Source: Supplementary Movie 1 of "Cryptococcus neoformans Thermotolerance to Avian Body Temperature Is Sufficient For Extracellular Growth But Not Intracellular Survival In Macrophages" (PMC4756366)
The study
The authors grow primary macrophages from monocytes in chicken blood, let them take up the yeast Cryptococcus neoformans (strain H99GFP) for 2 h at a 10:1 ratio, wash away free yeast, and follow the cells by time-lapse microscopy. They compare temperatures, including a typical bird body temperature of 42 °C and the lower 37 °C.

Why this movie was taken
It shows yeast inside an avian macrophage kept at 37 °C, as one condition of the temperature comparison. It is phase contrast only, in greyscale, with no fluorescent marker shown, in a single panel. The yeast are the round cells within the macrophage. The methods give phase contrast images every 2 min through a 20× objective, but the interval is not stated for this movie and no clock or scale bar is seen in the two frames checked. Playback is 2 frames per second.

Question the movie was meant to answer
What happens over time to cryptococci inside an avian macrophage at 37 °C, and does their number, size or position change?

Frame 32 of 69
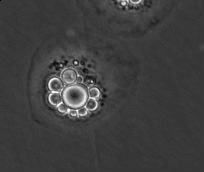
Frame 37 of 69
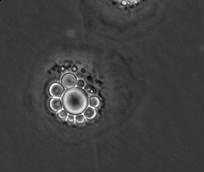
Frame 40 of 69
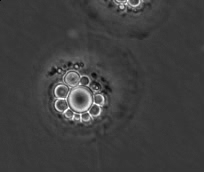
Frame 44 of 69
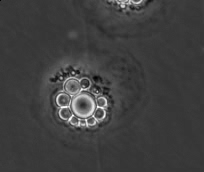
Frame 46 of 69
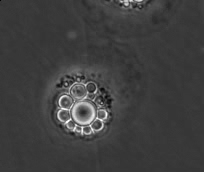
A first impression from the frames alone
Only the founder appears to keep budding; the first daughter makes no visible bud over about 38 frames. Seen: new dark spheres appear at about frames 31, 45 and 60, each against the grainy parent. The first daughter reaches about six-tenths of parent width, then nearly stops enlarging, and no new sphere can be assigned to it, although more than two parental intervals pass. Inference: growth inside this macrophage may be strongly mother-biased, with newborn cells needing a long growth phase or held back by the host. One-founder budding gives linear increase, so early doubling rates would mislead. The limit is that parentage is inferred from position because no neck is seen.

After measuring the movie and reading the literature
One first daughter yeast waits before budding
In one chicken macrophage at 37 °C, one yeast made three buds while its first daughter showed none for about nine hours, but a later movie that seems to show the same macrophage has more yeasts than one budding mother should supply, so the wait was probably temporary; its cause is untested.

Not tested: the cause of the delay, the parent of each bud by a visible neck, the same daughters in medium, and D1's fate after the movie. Everything below concerns one founder and three new cells in one macrophage.

Seen: at 37 °C a grainy yeast is joined by new spheres at frames 31-32, 45-46 and 60. Fig. 3b,c times imply about 15 min per frame, so one bud every 3.5 h. The first daughter, 1 of 1, shows no bud for about 37 frames, about 9 h. It grows from 5 to 10 px in 16 frames and then stays near 10 px until about frame 65. The two later daughters were followed too briefly to count. A bud out of plane or among neighbouring vesicles could have been missed.

Parentage is inferred. Gap measurements do not favour the founder for the second bud, nor for the third after its first frame. Similar emergence angles on the founder do favour it, as does the known habit of this fungus of budding repeatedly from one region, and the authors label it so.

The idea of lasting founder-only, linear growth is not supported. Movie S3 appears to be the same macrophage, starting at about 21-23 h. It has at least 9 resolved yeast-like cells at its first frame and at least 10 at frame 32, against 5-6 expected from the founder alone. Fig. 3d shows a second macrophage filling at 37 °C. But no daughter was caught budding, the gap is unfilmed, and uptake, fusion or miscounted vesicles remain possible.

The plainest explanation is that a small daughter needs time to grow. D1 had about one fifth of the founder's volume, small daughters wait longer in baker's yeast, and the authors report slow growth inside at 37 °C. Several measurements do not fit neatly. The founder's growth before its first bud, 14.5 to 15.5 px, is within fit error. D1 plateaued while its younger sibling reached 12.5 px. In Movie S5, at 42 °C, 1 of 1 labelled first daughters also waits, though it looks near mother size by eye. So size is only the leading guess, about 50%; a host brake or a sick individual is possible.

The source paper already presents the sequential budding. What remains is one daughter's plateau and silence, a single case of a known mother-daughter difference.

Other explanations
1) Host or compartment holds newborns back (about 15%): for - D1 flat for about 16 frames, smaller cells inside at 37 °C in Fig. 5d; against - D2 outgrew D1 in the same macrophage; no extracellular lineage control, so untested. 2) D1 is an impaired or dormant individual (about 20%, may coexist with transience in the population): for - its plateau, D2 overtaking it; against - it looks intact, c' also waits. S3 cannot exclude it because D1 is not identified there. 3) D2 or D3 came from a daughter (about 10%): for - gap distances; against - similar emergence angle and the authors' labels. 4) Hidden bud on D1 (about 10%). 5) S3 cells gained by uptake or macrophage fusion, or host vesicles counted as yeast (about 10-15%): cannot be ruled out across the unfilmed gap; no fluorescence in S3.

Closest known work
Nearest: PMC4756366 (source, opened): same cell, same sequential founder budding; what is left is one daughter's growth plateau and about 9 h without a visible bud. PMC7957021 (opened): C. neoformans in Sabouraud medium, a daughter every 1.3 h, repeatedly from one region of the mother, and daughters later bud; no host, no first-bud delay measured in the part read. PMC2756959 (passages opened): S. cerevisiae daughters have longer G1, clearer in poor medium; other yeast, no host. PMC5137879 (passages opened): small early-G1 C. neoformans daughters synchronised in rich medium, about 75 min bud period; no macrophage. PMC7824483, PMC11050866 (passages opened): mother-daughter ageing differences; the latter did not assess intracellular replication rates. PMC5908794 (search abstract only): dormant cells in C. gattii division of labour.

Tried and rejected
Unconstrained circle fits locked onto the founder's interior (11 px) and several D1 frames; constrained fits depend on hand-set seeds and radius ranges. The gap test for parentage did not separate the candidates and in several frames pointed to a daughter. The S3 frame 1 fit of 13 px for one large cell went against 'four founder-sized cells' and may be a misfit (17 px at frame 32). S4 dropped as too crowded. Six literature searches showed no intracellular Cryptococcus lineage tree; a limited search.

